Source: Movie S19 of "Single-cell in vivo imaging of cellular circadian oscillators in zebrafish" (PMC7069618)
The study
The authors made a transgenic zebrafish line, Tg(nr1d1:VNP), in which the promoter of the core clock gene nr1d1 drives a short-lived nuclear fluorescent protein (Venus-NLS-PEST). They image it in living larvae to follow the clock reporter in single cells during development and under different lighting.

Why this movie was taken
It shows one larva (DD fish 1) raised in constant darkness from soon after fertilisation, for comparison with larvae raised in light-dark cycles. The pineal gland region was imaged from the dorsal side by two-photon microscopy. Green is the nr1d1:VNP reporter. Seven image stacks of the same fish sit side by side, left to right: 3.5, 4.0, 4.5, 5.0, 5.5, 6.0 and 6.5 days postfertilisation (12 h apart). Playing the movie appears to step through the planes of all seven stacks together, so developmental time runs across the panels, not along the frames. Tilted black edges are probably from image alignment. Plane spacing, depth direction and scale are not given.

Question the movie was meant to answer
In a larva raised in constant darkness, does reporter signal in pineal cells change between time points, and if so in what pattern?

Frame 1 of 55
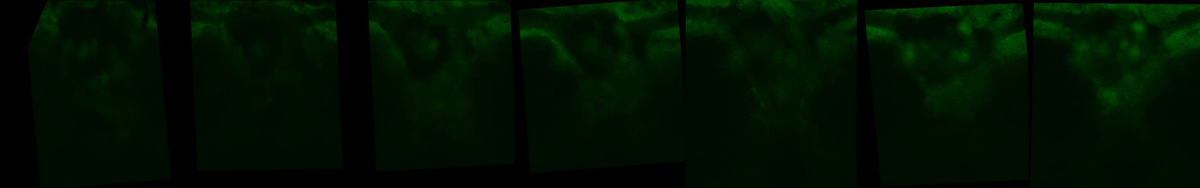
The pineal gland, a small light-sensitive organ under the skull roof, holds photoreceptor-like cells that each carry a clock and together time the night-time release of melatonin. In vertebrate clocks generally, CLOCK and BMAL proteins switch on nr1d1, whose product represses bmal1 in turn. Because Venus-NLS-PEST collects in the nucleus and is degraded quickly, each nucleus should roughly track recent nr1d1 promoter activity. This larva has had almost no light to set or align its clocks. Sampling every 12 h catches two opposite phases of a roughly 24 h cycle, so a shared rhythm should alternate high and low between stacks, while maturation without synchrony should give a steadier rise. Drifting, unaligned cells could also blur any group rhythm.

In this first plane, reporter expression is weak. At 6.0 and 6.5 days, a few rounded, soft-edged spots, probably reporter-positive nuclei partly out of focus, sit among dark tissue, and they differ in brightness from cell to cell. At 3.5 to 5.0 days the same region shows mostly faint, diffuse signal, with brighter bands along the tissue borders that may be skin or autofluorescence. The older stacks look brighter, but one plane cannot separate rising expression from slightly different depths.

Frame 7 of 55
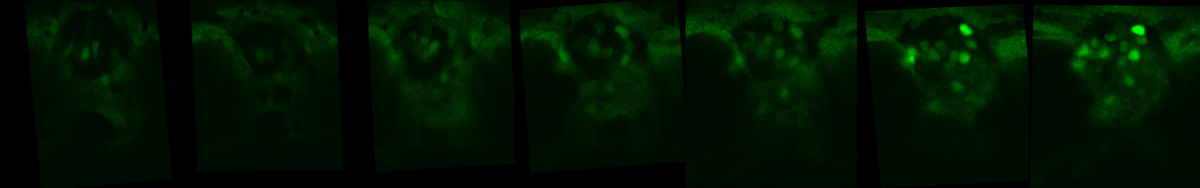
Individual pineal cells now resolve as compact, reporter-positive nuclei as the focus moves into the gland, so the brightening since the first plane reflects depth, not promoters switching on. This corrects the diffuse look of the younger stacks: a few nuclei are distinct at 3.5, 4.5 and 5.0 days, while 4.0 days shows barely one.

Across ages, this plane suggests more nr1d1 promoter activity in the older gland. Labelled nuclei are more numerous and brighter at 6.0 and 6.5 days, with 5.5 days dimmer and closer to 5.0 here. Apart from the low count at 4.0 days, which one plane cannot separate from a difference in depth, levels do not alternate high and low. That favours maturation over a strong shared rhythm, although 12 h sampling at mid-slope could hide one.

One nucleus at the gland's edge, probably the same cell, outshines its neighbours at both 6.0 and 6.5 days. Because the reporter is short-lived, that cell probably kept transcribing strongly, so cells seem to differ in baseline expression as well as perhaps in clock phase.

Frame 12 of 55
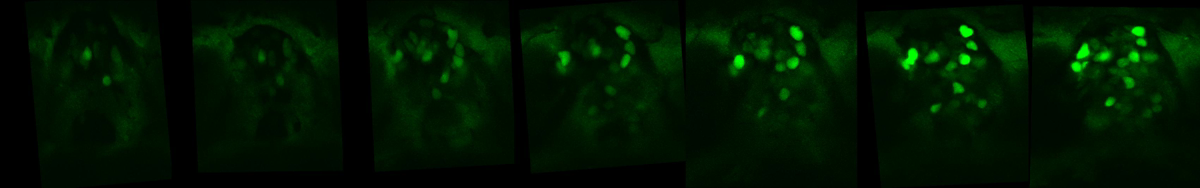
Pineal cells along the gland's margins are carrying the strongest nr1d1 promoter activity, while most cells clustered in the centre stay dimmer. Their nuclei sharpen as the focus moves through them, most clearly at 5.5 days, where two cells on opposite flanks become the brightest. The gland at 5.5 days now looks brighter than at 5.0, unlike a few planes earlier, so its dimness there was largely a matter of depth.

A similar arrangement of flank nuclei recurs from 5.0 to 6.5 days, so these are probably the same cells, and in this plane they tend to brighten with age. Venus-NLS-PEST is short-lived, so a strong shared 24 h rhythm should make them dip at alternate 12 h samples, unless sampling fell mid-slope. No such dip appears after 4.0 days, which still shows only a few faint nuclei. This strengthens the case for rising baseline expression, probably as the cells mature. Near-saturated nuclei prevent a fair ranking of 6.0 against 6.5 days.

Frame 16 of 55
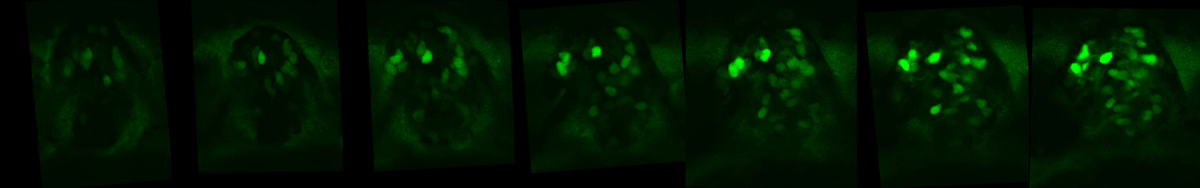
Farther through the gland, many more pineal cells prove to carry nr1d1 promoter activity, mostly at modest levels, with a few strong expressers among them. From 5.5 to 6.5 days, dim nuclei fill in around and between the bright ones. At 5.5 days, a second strong nucleus sharpens beside the bright flank cell while others fade, as expected when focus passes through a layered tissue.

The 4.0-day stack now shows a cluster of distinct nuclei, at least as many as at 3.5 days, so its emptiness in earlier planes was largely depth. That removes the main hint of alternation and fits a gradual rise, although 4.5 and 5.0 days look similar here.

Strong expression is also less confined to the margins than it first seemed: a nucleus inside the flank group, probably the same cell, stands out from 4.0 to 6.5 days. At its brightest it climbs from 4.0 to 5.0 days and then stays near the display ceiling, so its later levels cannot be ranked. Its persistence above its neighbours suggests a cell-specific expression level, probably reflecting cell type or maturity more than clock phase alone.

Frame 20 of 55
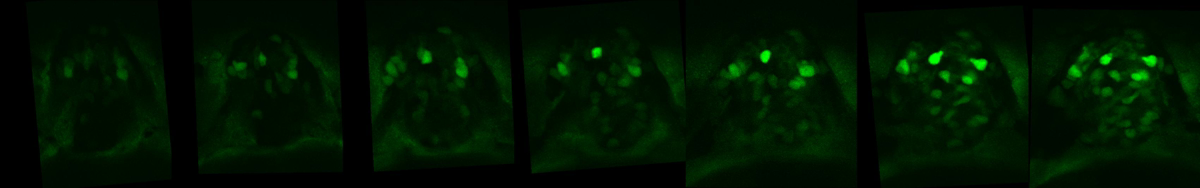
Pineal cells on both sides of the gland now prove to be strong nr1d1 expressers. As the focus moves on, the first flank group fades while a nucleus on the opposite flank sharpens at 4.5 and from 5.5 to 6.5 days. The inner nucleus stays bright throughout, so strong expression belongs to a few scattered cells rather than to one side.

That opposite-flank nucleus, if it is the same cell, is dimmer at 5.0 days than at 4.5 or 5.5 and is still brightening from plane to plane, so it is probably just not yet in focus. A clock trough in one cell is less likely, and the inner nucleus shows no matching dip. Across the gland, the rise with age still dominates, with 3.5 and 4.0 days weakest.

Toward the gland's broad end at 4.5 days, dim nuclei partly ring a dark centre. Zebrafish pineal photoreceptors are known to face a lumen, so this is probably that cavity.

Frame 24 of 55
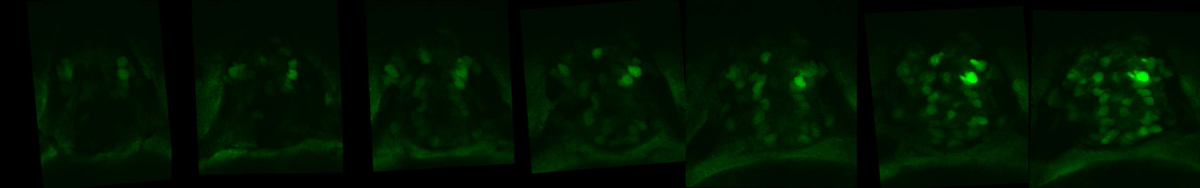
Pineal cells appear to line a cavity: as the focus moves on, modest nr1d1 expressers sharpen at 6.0 and 6.5 days into rows along both sides and the broad end of a darker centre. A fainter arc at 4.5 days suggests the same layout, strengthening the lumen interpretation.

One flank cell becomes by far the brightest at 6.0 and 6.5 days while the inner nucleus fades, so that nucleus stays bright only over a limited depth. In the oldest stacks, short finger-like extensions from the bright cell point inward, and a second bright cell nearby also tapers to an inward tip. VNP is normally nuclear, so in these strong expressers some probably spills into the cytoplasm, outlining processes that could be a photoreceptor's lumen-facing end or neurites.

The flank nuclei at 5.0 days now look at least as bright as at 4.5, so there was no trough in the opposite-flank cell. The neighbourhood still brightens overall with age, without a clear 12 h alternation, favouring maturation over a strong shared rhythm.

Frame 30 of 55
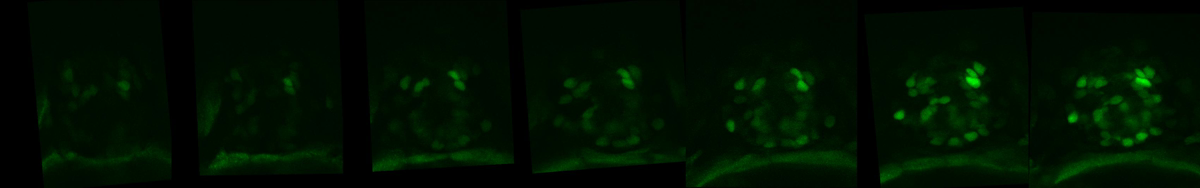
Pineal cells with active nr1d1 promoters form an arc around the gland's broad end. As the focus moves on, that row sharpens from 4.5 to 6.5 days while the side rows soften. A few dim nuclei and a hazy glow lie inside the ring, so the darker centre is not simply an empty lumen; photoreceptor ends or out-of-focus cells may fill part of it.

The brightest flank cell at 6.5 days turns elongated as separate nuclei sharpen beside it. One of its extensions may have been the edge of such a neighbour, but the innermost tip fades by itself, so reporter spilling into a process remains possible. An isolated nucleus outside the ring also sharpens from 5.5 to 6.5 days; its identity is unclear.

The rise comes in uneven steps: 3.5 and 4.0 days low, 4.5 to 5.5 intermediate, 6.0 and 6.5 highest. The flank pair opposite the brightest cell behaves differently. Its two neighbouring nuclei, probably the same cells throughout, are dimmer at 5.0 than at 4.5 or 5.5 days, and dimmer at 6.0 than at 5.5 or 6.5, even when each is judged where it is brightest. A rhythm riding on the rise is therefore plausible in these two cells, but most others do not share it.

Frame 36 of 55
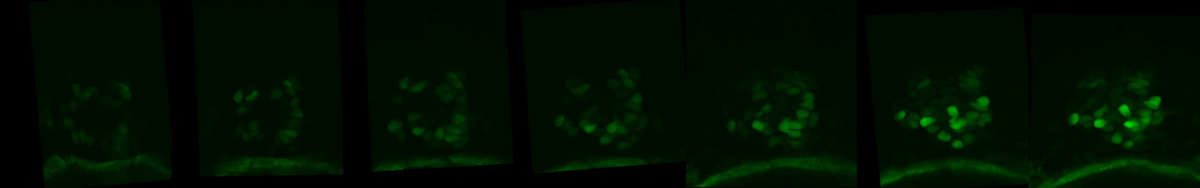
Strong nr1d1 expressers sharpen inside the former ring at 6.0 and 6.5 days, as the bright flank group fades. The hazy glow seen there resolves into distinct nuclei, so it came at least partly from out-of-focus cells. In the older gland, pineal cells therefore appear to cover the cavity on this side, while at 3.5 and 4.0 days the centre stays dark. The labelled cluster has also moved steadily toward the gland's broad end from plane to plane, so the planes probably cut the gland at a slant.

At 3.5 and 4.0 days, a ring of dim nuclei only now becomes clear, resembling the arrangement seen several planes earlier in older stacks. Matching planes therefore do not sample quite matching depths between the two youngest stacks and the rest, through alignment or growth, and age differences judged in one plane are less secure. Even so, these younger rings remain dimmer than the older ones did when in focus, and 6.0 and 6.5 days are both bright. Twelve hours apart, they show no obvious opposite phases, so rising expression with maturation still fits better than a strong shared rhythm.

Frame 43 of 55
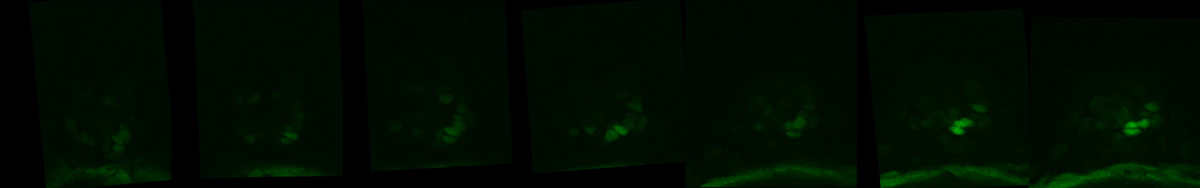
The last pineal cells with strong nr1d1 promoter activity in this direction form a compact group on one flank toward the gland's broad end, as most other nuclei fade. At 6.0 and 6.5 days, the brightest nucleus proves to have a flattened partner across a thin dark gap, and a third nucleus lies beside them. They are probably tightly packed neighbours; a depth series cannot show whether they arose by division.

A similar group appears in every stack, giving a useful landmark for comparing ages. It is weak at 3.5 days, stronger from 4.0 to 5.5, and strongest at 6.0 and 6.5, supporting the rise with maturation. It is dimmer here at 5.5 than at 5.0 days, but at 5.5 it was sharpest a few planes earlier and was then as bright as at 5.0. The difference is therefore one of depth, not a clock trough.

At 3.5 to 4.5 days the centre stays dark as the ring fades, so the cells at this end lie mainly to one side instead of closing a complete cup.

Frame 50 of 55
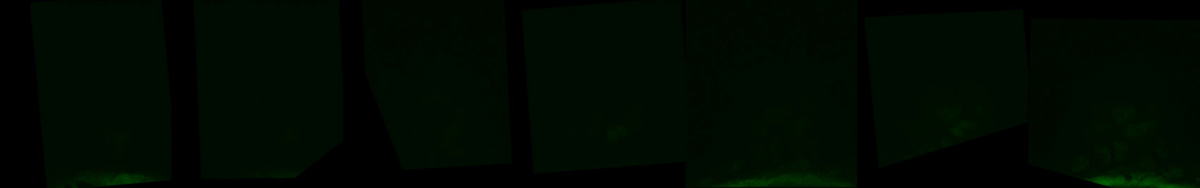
The focus is leaving the pineal gland, so its strong nr1d1 expressers fade together at every age. This marks the limit of the labelled cell cluster, not promoters switching off. At 6.0 days the neighbouring pair dims in place, keeping its dark gap, while the third nucleus is lost first. The pair is therefore probably two separate cells at similar depth, the third slightly offset.

Faint traces of the group remain in every stack, clearest at 5.0 and 6.0 days. Stacks also run out at tilted edges, so missing signal near them says nothing about the cells.

Meanwhile a second set of weak reporter-positive cells comes into focus from 5.5 to 6.5 days. These dim patches lie over and around the fading group and out to the border band. Several sharpen while the pineal nuclei beneath or above them blur, so they are separate cells and not blurred pineal nuclei. Their sparse spread past the gland suggests a thin covering layer, perhaps meninges or skin, with low nr1d1 promoter activity; no marker identifies them here. They should not be counted as pineal cells when ages are compared.

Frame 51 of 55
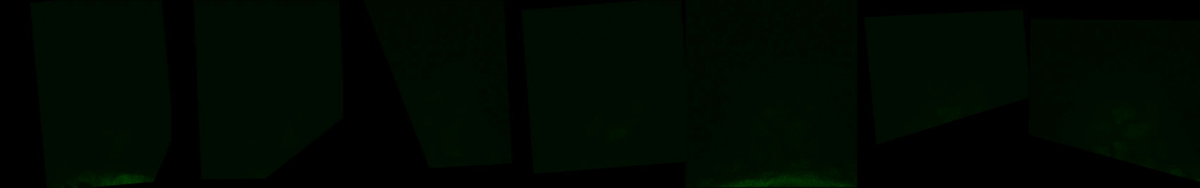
The pineal cells are now almost entirely out of the imaged planes, and nothing here suggests that their nr1d1 promoters changed. A faint remnant of the flank group persists most clearly at 5.0 days. At 6.0 days the tilted edge now passes over the neighbouring pair, so its disappearance is missing data; only a weak patch beside it is left at the cut.

At 6.5 days, several of the weakly labelled patches dim but keep their positions and the dark gaps between them. That persistence fits separate cells crossing adjacent planes better than a general haze. They remain weak nr1d1 expressers of unknown identity, probably in the layer next to the gland. The edge also removes most of the bright border band at 6.5 days, while those at 3.5 and 5.5 days remain.

With the matching cells dim or cut off, this plane cannot separate rhythm from maturation.

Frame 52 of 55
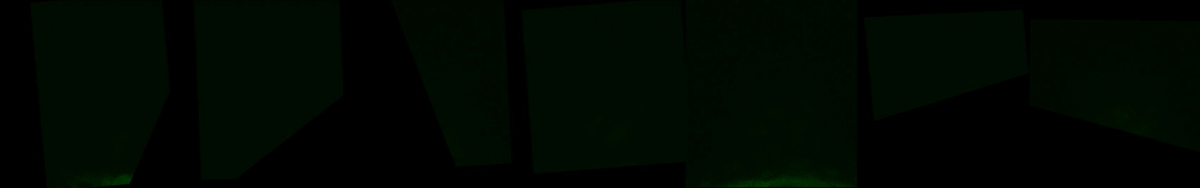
The pineal cells remain essentially outside the sampled planes, and nothing here points to a change in nr1d1 promoter activity. At 6.5 days, the two labelled patches farther from the cut edge fade in place and blur, as expected of cells passing out of focus. The other two are lost because the tilted edge has advanced over them, so that loss is missing data.

Very faint reporter signal persists at 5.0 days, where it is the last blur of the flank group, and in several small patches with dark gaps between them at 5.5 days. Those patches resemble the weak expressers seen next to the gland at 6.5 days, so they are probably the same layer. So close to background, neither can be used to compare promoter activity between ages. The question of rhythm versus maturation still rests on the in-focus planes.

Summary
The pineal gland is a cluster of light-sensitive cells, each probably with its own clock. The nr1d1 promoter is part of that clock, and because VNP is short-lived, nuclear signal roughly tracks recent promoter activity. Frames step through depth, while age runs across the seven stacks.

In this dark-raised larva, summed nuclear signal over whole stacks rises at every step from 3.5 to 6.0 days, a little over threefold, then levels off at 6.5. Detectable nuclei increase from about 60 to 90. Surrounding tissue shows no matching trend, so a general gain in brightness does not explain the rise. A few cells far outshine their neighbours, and similar bright cells recur in place across ages. Midway through the stacks, nuclei surround a darker centre, probably the lumen. Past it, strong expressers lie mainly on one flank before the focus leaves the gland and weak expressers of a neighbouring layer appear. Brightening and fading along the frames is cells crossing focus, not promoters switching. The rise with age probably reflects maturing photoreceptor-like cells.

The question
Largely answered for this fish. Reporter signal changes between time points as a rise to a plateau, without shared high-low alternation every 12 h. A light-dark larva from the same study shows what alternation looks like: most matched cells rise from 5.0 to 5.5 days, fall by about a third at 6.0 and rise again at 6.5. In this larva the typical cell instead rises from 5.5 to 6.0 days and holds level at 6.5. Single-plane dips in the opposite-flank cell at 5.0 days and the last flank group at 5.5 days were depth differences. One pair of neighbouring nuclei (frame 30) does alternate, low at 5.0 and 6.0 days, so single-cell rhythms are possible. Unaligned clocks would fit earlier work: in zebrafish embryos kept without light, pineal oscillators are thought to run out of phase (PMC4009245). One fish, 12 h sampling, an unknown phase in darkness and near-saturated nuclei limit the conclusion.

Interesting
First, a few cells stay much brighter than their neighbours across ages. They may be a distinct photoreceptor subtype or earlier-maturing cells. I am fairly sure of the heterogeneity, less sure of cell identity over time. Hourly tracking with a constitutive nuclear marker and opsin labelling would test this.

Second, two neighbouring cells seem to alternate while most cells only rise. This could be a local, self-sustained rhythm that darkness left unaligned with the rest, or chance in a few dim nuclei. Confidence is low, since only about one in ten tracked cells shows the pattern. Imaging every two hours over several days in darkness would tell.

Third, the strong expressers farthest along the stack lie on one flank at every age (frame 43). They are probably an asymmetric part of the pineal. The parapineal, which in zebrafish lies on the left (PMC9780773), is a less certain alternative, because image orientation is not given. Parapineal markers, or larvae with reversed asymmetry, would test it. Dark-raised clock mutants would show whether the rise with age needs a working clock.

